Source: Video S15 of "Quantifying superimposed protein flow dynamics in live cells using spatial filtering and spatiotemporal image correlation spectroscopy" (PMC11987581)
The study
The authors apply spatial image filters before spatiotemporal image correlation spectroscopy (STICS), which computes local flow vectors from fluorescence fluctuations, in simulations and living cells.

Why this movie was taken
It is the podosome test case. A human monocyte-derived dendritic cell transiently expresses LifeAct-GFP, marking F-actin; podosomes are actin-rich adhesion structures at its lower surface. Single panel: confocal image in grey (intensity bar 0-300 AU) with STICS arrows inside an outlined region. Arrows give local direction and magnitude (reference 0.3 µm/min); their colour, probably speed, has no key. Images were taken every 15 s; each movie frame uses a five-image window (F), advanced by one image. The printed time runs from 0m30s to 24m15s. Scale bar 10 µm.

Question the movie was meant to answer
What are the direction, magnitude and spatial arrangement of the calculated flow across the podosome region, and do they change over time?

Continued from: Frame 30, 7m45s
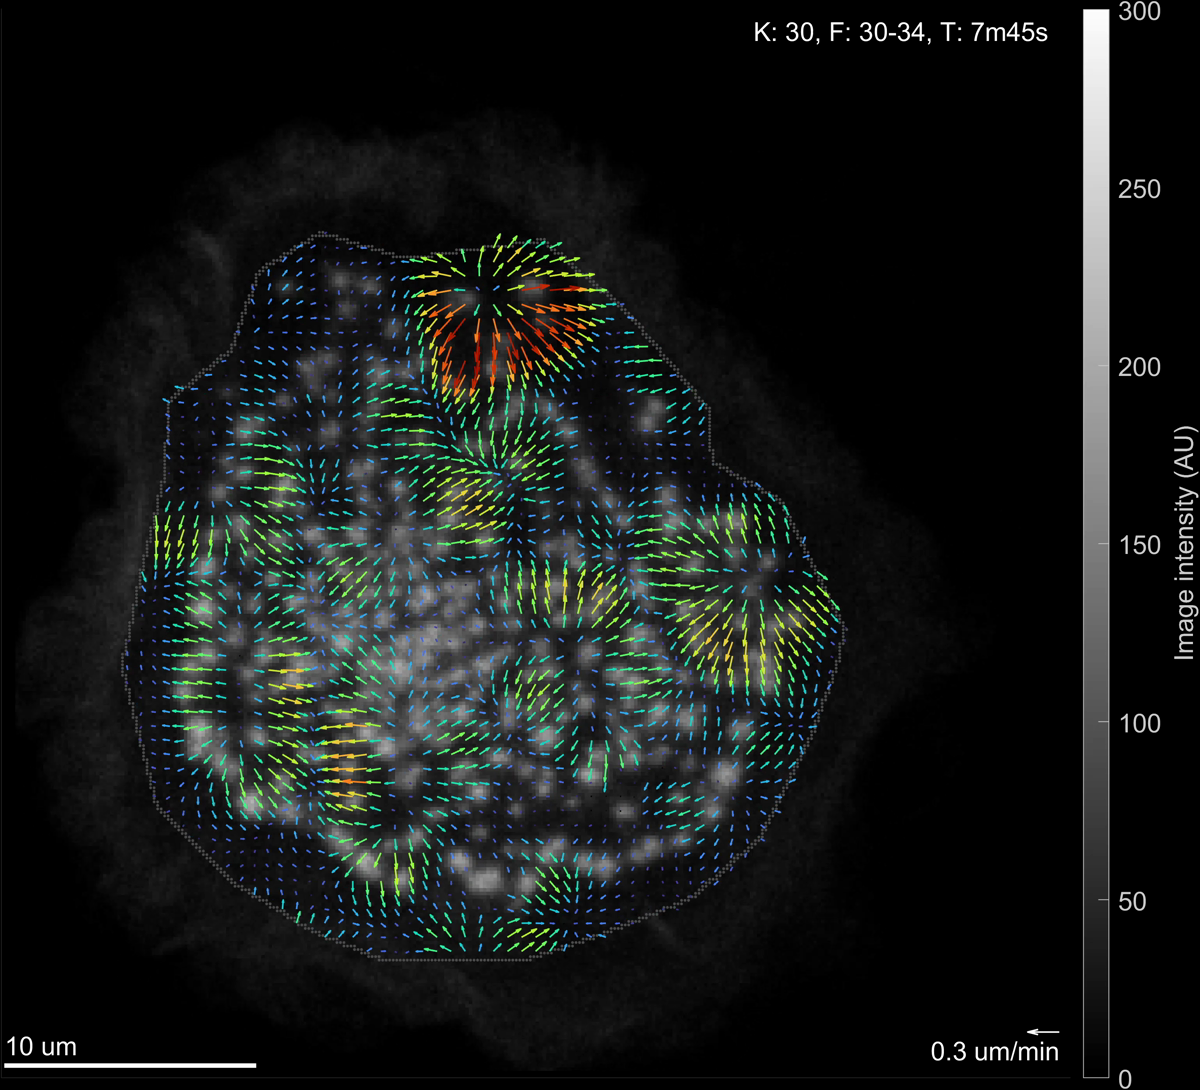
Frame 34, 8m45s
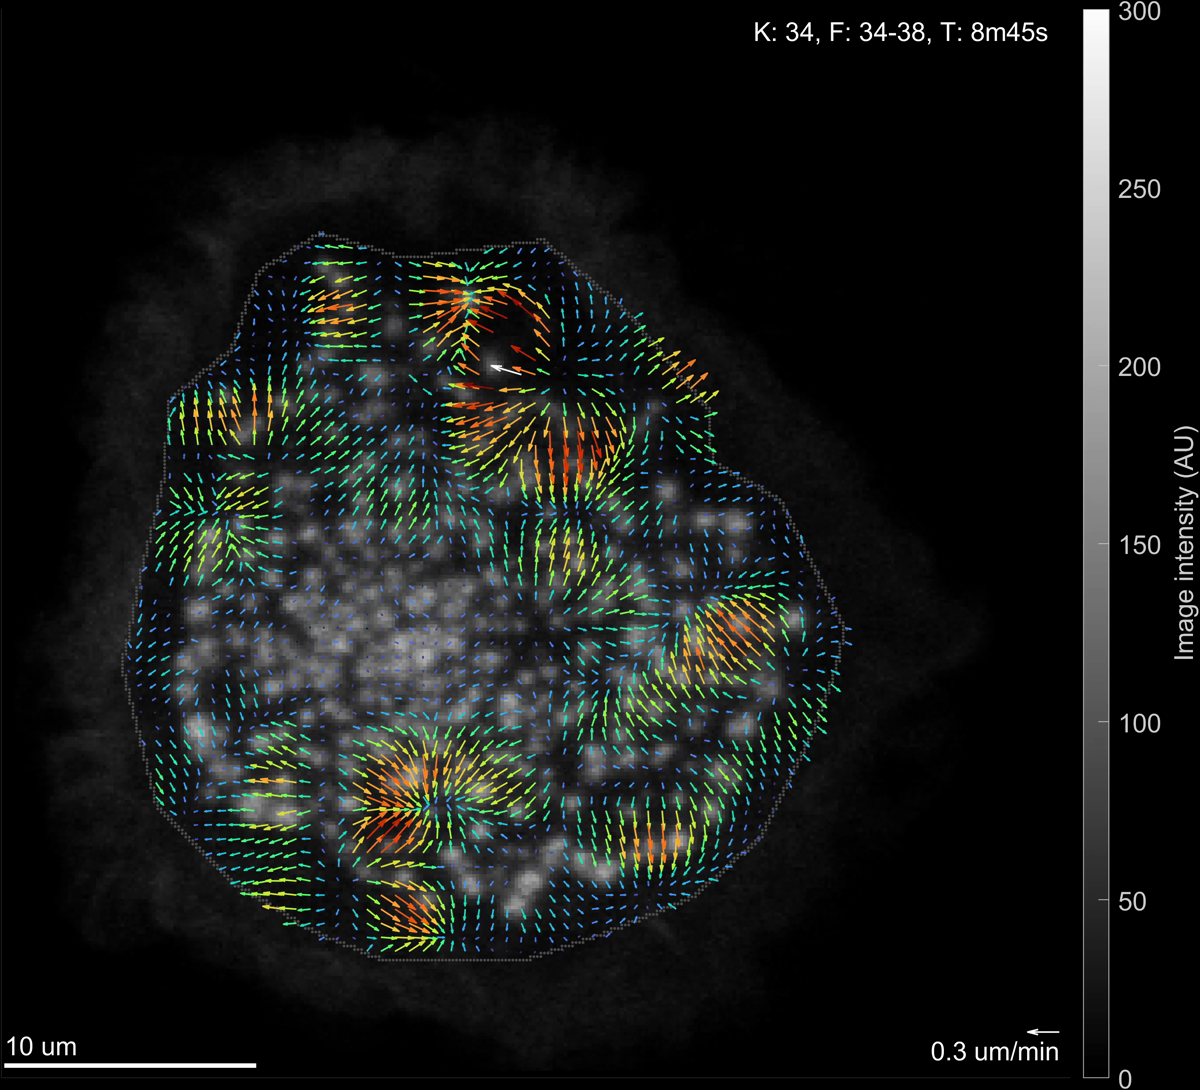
The dendritic cell has restored its dense podosome cloud while losing actin around it. The cloud recovered from its slight dimming by about 8m30s, gaining about a tenth, and is now a compact field of many cores, still with almost no net flow. As cores remain crowded there throughout, local assembly is more likely than podosomes gathering from elsewhere.

Cores thinned between the cloud and the flank near the sparse end, where fast vectors spread outward from 8m00s to 8m15s, then weakened; F-actin there fell by about half. A gap also opened between the cloud and the lateral lobe, losing more than a third, with slower outward vectors. Both fit local disassembly beside surviving neighbours. The rear arc lost some of its cores too, so it was not a stable rim.

The sparse end's fast divergence ended by 8m30s, giving way to partly sideways flow. The actin convergence nearer the cloud persisted but shifted toward the lateral lobe, where F-actin has risen, now opposite a new source. The fastest vector lies in nearly core-free actin, so it may be noise.

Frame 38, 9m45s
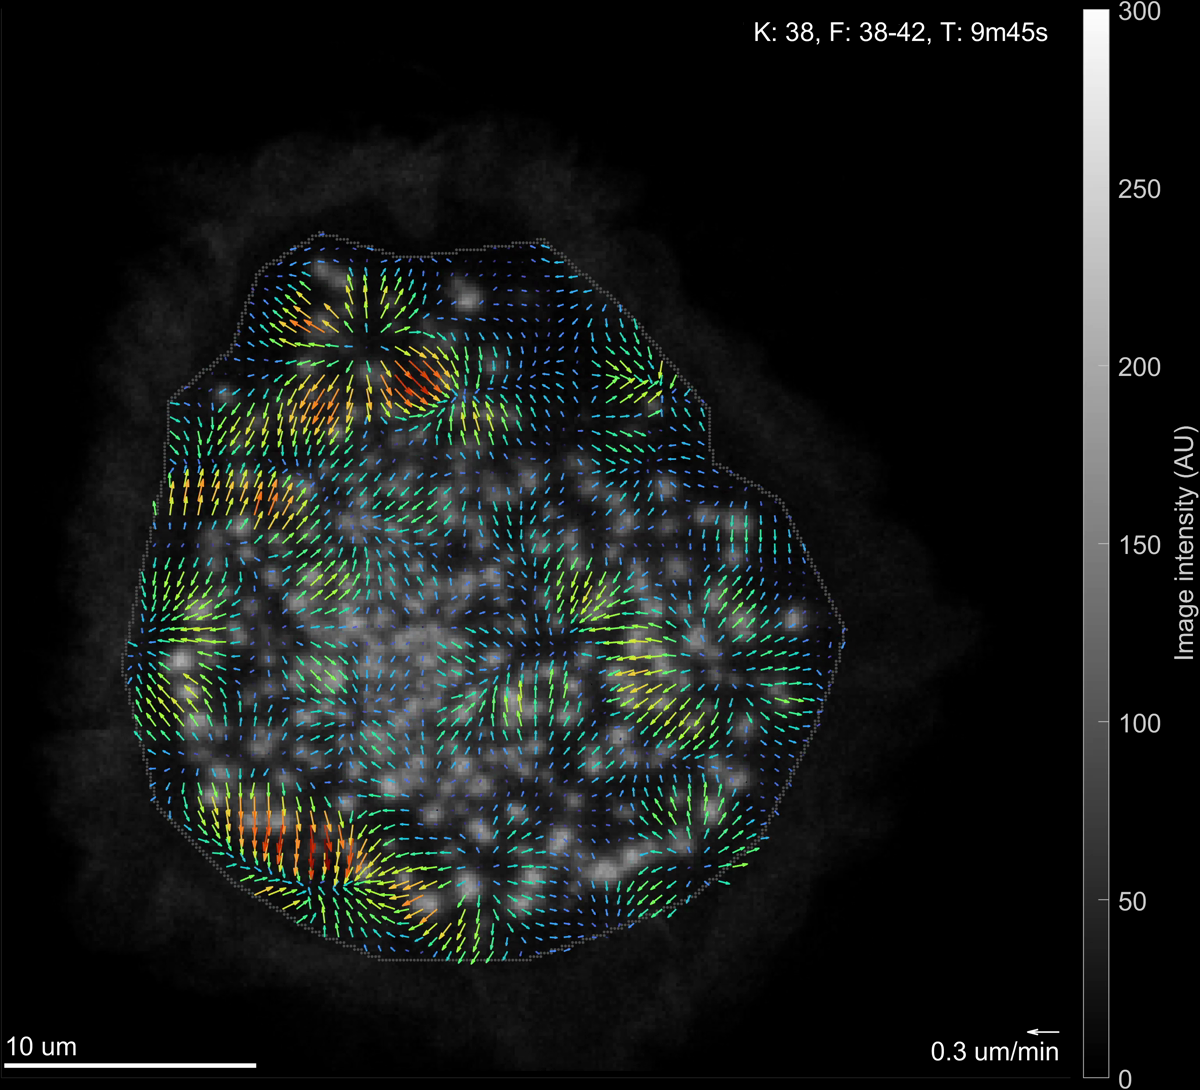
The dendritic cell has opened its dense podosome cloud again, so the compact state of 8m45s lasted less than a minute. By 9m15s the cloud had dimmed and resolved into separate cores. Ordered vectors then crossed part of its normally still interior, and weak flow remains there. At the same time cores appeared or brightened around it: toward the sparse end, in the lateral-lobe gap and in the thinned area toward the rear. Because these sites filled within about a minute, over micrometres, local assembly probably did more than core migration. LifeAct-GFP cannot show whether actin was exchanged between sites.

Toward the flank, F-actin thinned from about 9m00s and vectors spread both to the margin and to the cloud, again fitting local loss between surviving cores.

The sparse end's fast divergence on its lobe side was nearly gone by 9m30s, while another grew on its flank side. At the rear flank, fast marginward flow appeared only by 9m45s and meets inward flow near the region's edge, so its speed is uncertain.

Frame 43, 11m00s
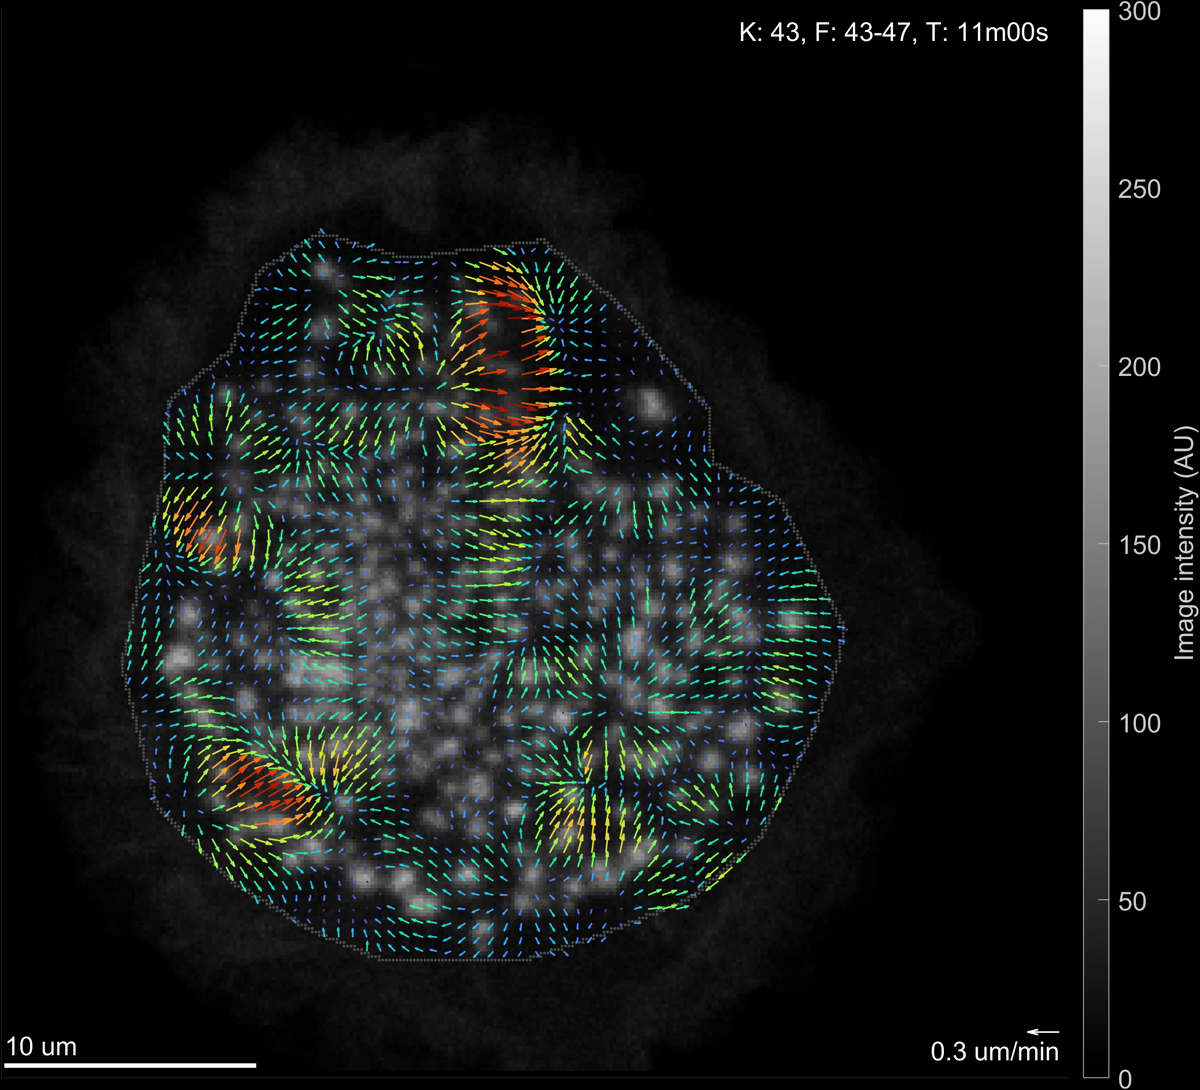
The dendritic cell has opened its podosome cluster along its length: the dense cloud, still bright at 10m00s, has lost about 15% of its F-actin since 9m45s and resolved into a column of separate cores running from the sparse end toward the rear. F-actin has also thinned on its flank side. On its lobe side, vectors have pointed toward the lobe since 10m45s, while F-actin in the nearer part of the gap rose by about a fifth. Actin loss in the cloud beside gain in the gap would draw these vectors, although relaxed contractile links could contribute.

The clearest link between flow and assembly is an isolated core near the margin, between the sparse end and the lobe. Vectors converged there from 10m00s, the core was bright by about 10m30s, and the flow then faded; its F-actin nearly tripled from 9m30s. A core gaining actin in place could draw such vectors without inward transport.

In the sparse end, the old divergence ended by 10m15s. A fast, lobe-directed flow began around 10m45s, where a previously bright core had dimmed. The rear-flank flow stayed fast but reorganised, so it was not a steady marginward stream.

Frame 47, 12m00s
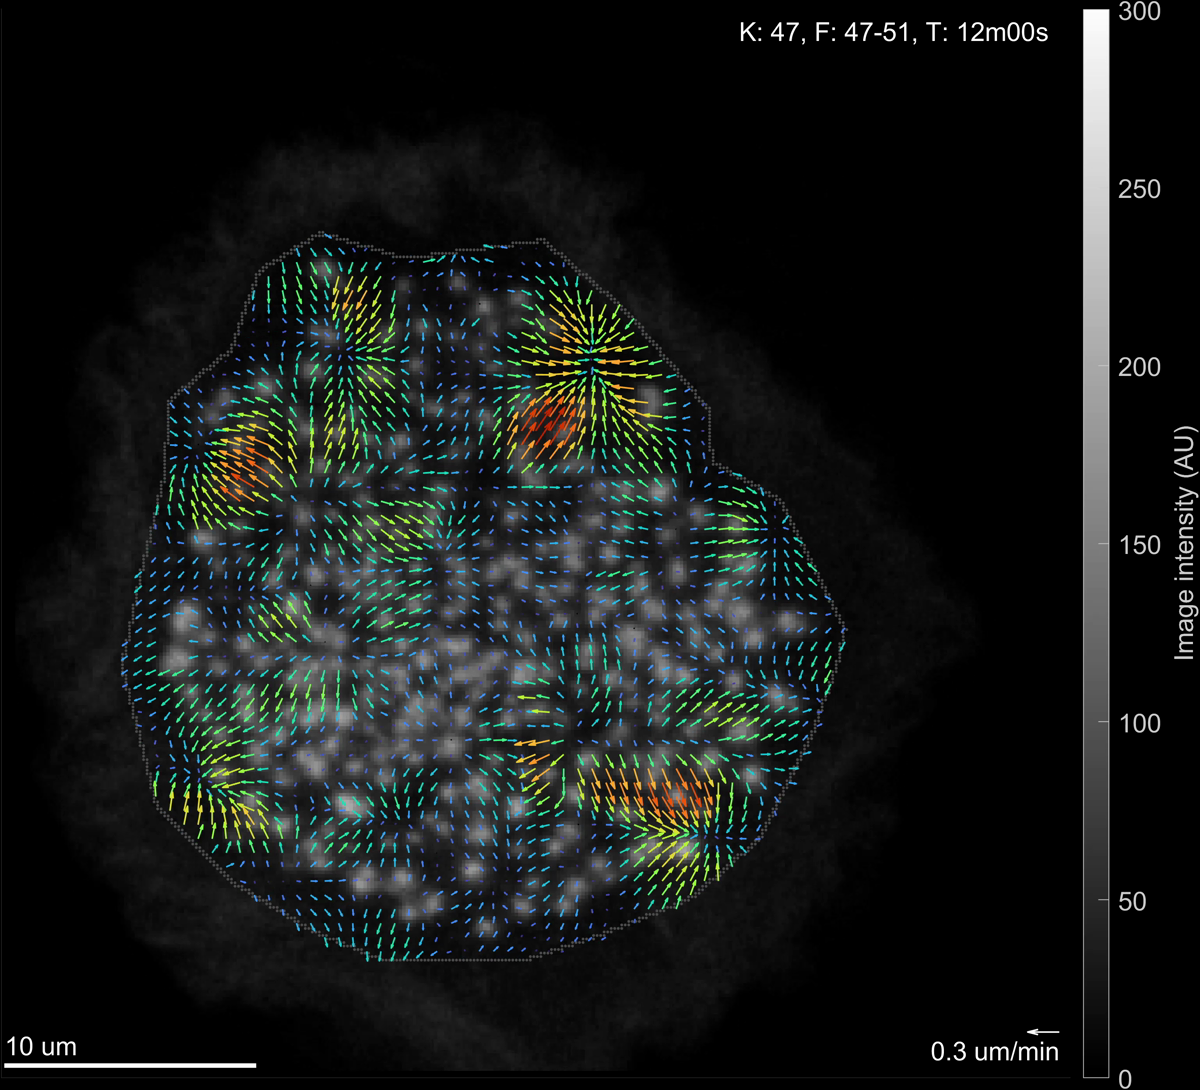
The dendritic cell has lost the dense cloud that dominated its cluster. The cloud's F-actin has fallen by more than a quarter since about 9m00s, in its cores and in the fill between them, while the rest of the cluster kept its average brightness, so this is redistribution or local disassembly rather than bleaching. Actin was also lost from the end of the central column nearest the sparse region. A broad band of separate cores now runs from the flank through the rear part of the cloud into the lateral lobe.

The cloud's usually still interior moved in an ordered way as this happened: outward radial vectors were strong at 11m30s to 11m45s, then collapsed as the patch's centre thinned by about a fifth. On its lobe side they met opposing flow. Local disassembly beside new assembly explains both, though relaxing contractile links could contribute.

The fast lobe-directed flow near the sparse end had largely ended by 12m00s; its most extreme vectors at 11m15s to 11m30s lay around newly appearing cores, so they may not represent transport. The isolated marginal core has dimmed, and vectors now converge beside it. Between the rear and the lobe, another gap has opened with outward flow.

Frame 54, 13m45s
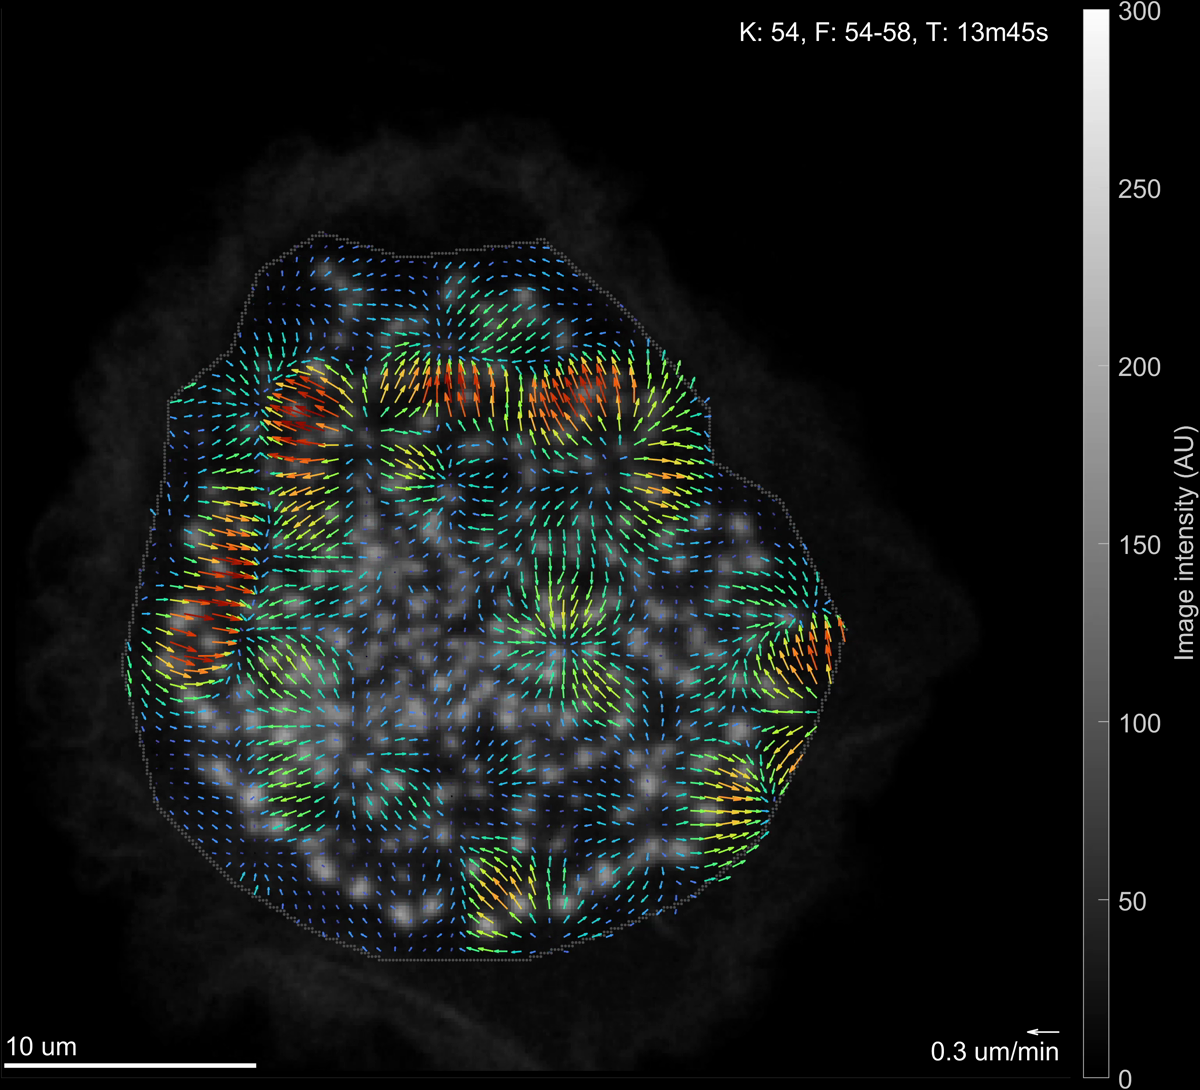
The dendritic cell has drawn a second arc of podosomes along its rear margin while strengthening podosome actin between cloud and lateral lobe. Fast rear-margin flow passed through by 12m30s to 13m15s, mostly faded by 13m30s and left bright cores around a sparser interior, the same sequence as near 7m45s. This recurrence suits repeated local actin assembly better than steady transport.

Between cloud and lobe, vectors converged from about 12m30s, at first near the reference speed and toward the rear, and now point into a spot where F-actin has risen by about half. Assembly in place would draw flow from every side like this, though contractile pulling could contribute. The flank went the other way first: strong outward flow at 12m15s to 12m30s gave way to a thinned gap. Fast, apparently inward vectors now occupy that margin as the gap refills, so any outward movement did not last.

The cloud has extended again toward the sparse end, mainly on its flank side, with little net flow inside. Beyond it, actin thinned near the old marginal convergence, which was lost by 13m00s. Fast vectors now run from there toward the sparse end; released contractile links could contribute.

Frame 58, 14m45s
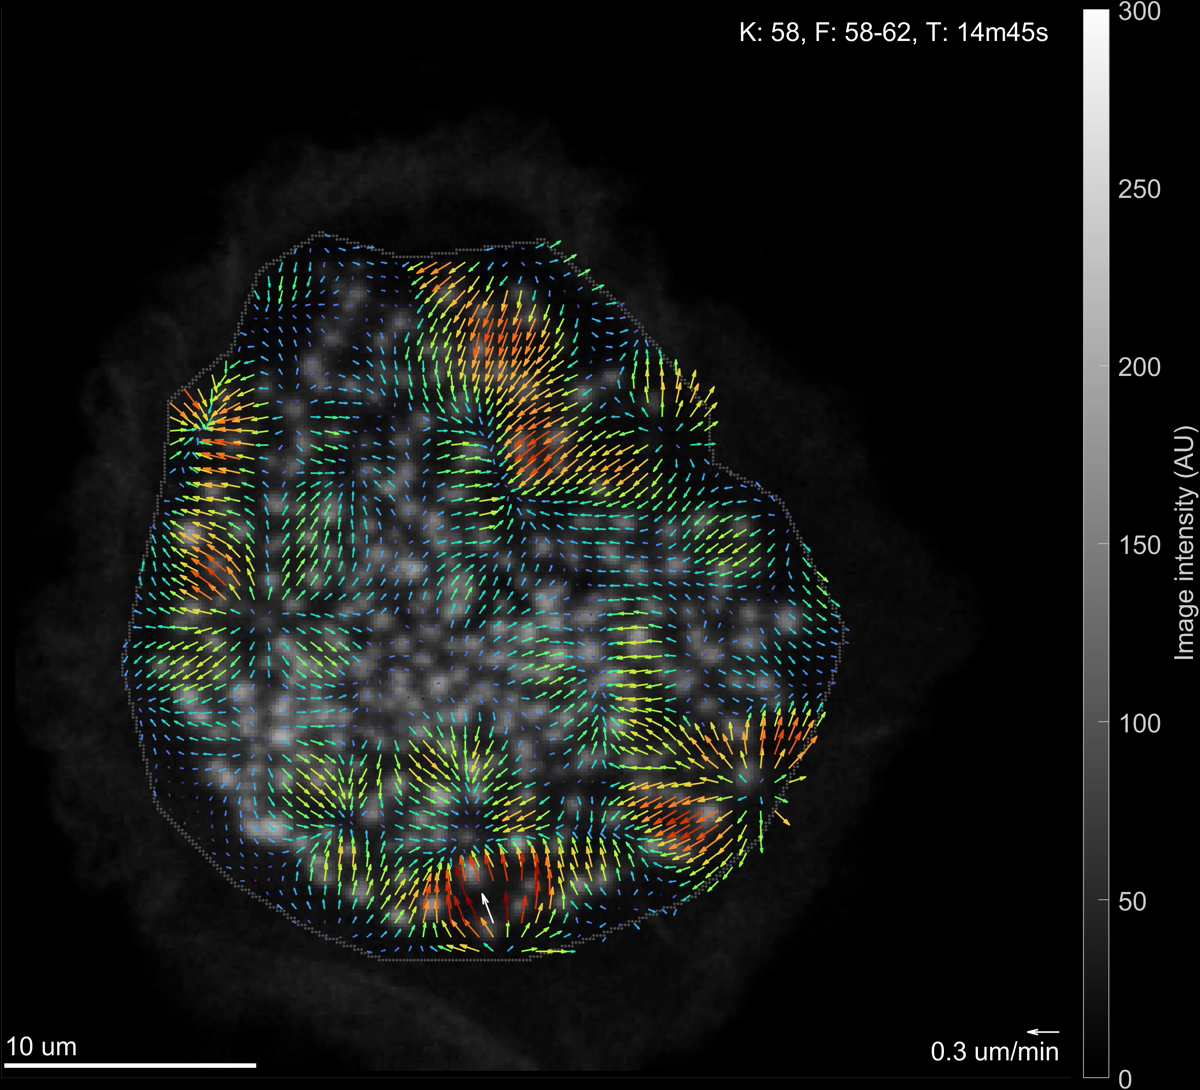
The dendritic cell has thickened the band of podosomes joining its cloud to the lateral lobe while dismantling the middle of its second rear arc. F-actin in the cloud-lobe band has risen by a further quarter as its convergence faded, again suggesting assembly in place.

At the rear, vectors converged on a spot inside the arc from 14m00s, then flow from the margin strengthened to about the reference speed as the arc's central cores dimmed. F-actin inside the arc has risen by more than half since 13m45s while the arc's middle lost about a third. Actin loss at the margin beside gain further in would produce this flow without transport, though contractile pulling is possible and LifeAct-GFP cannot exclude it.

The flank reversed: inward flow faded by 14m15s, and vectors then spread from a thinning gap toward the margin as cores brightened toward the rear. Beside the sparse end, a divergence peaked at 14m15s to 14m30s as more than half of the F-actin there was lost, and flow now points back toward the cluster. Such reversals again argue against steady transport.

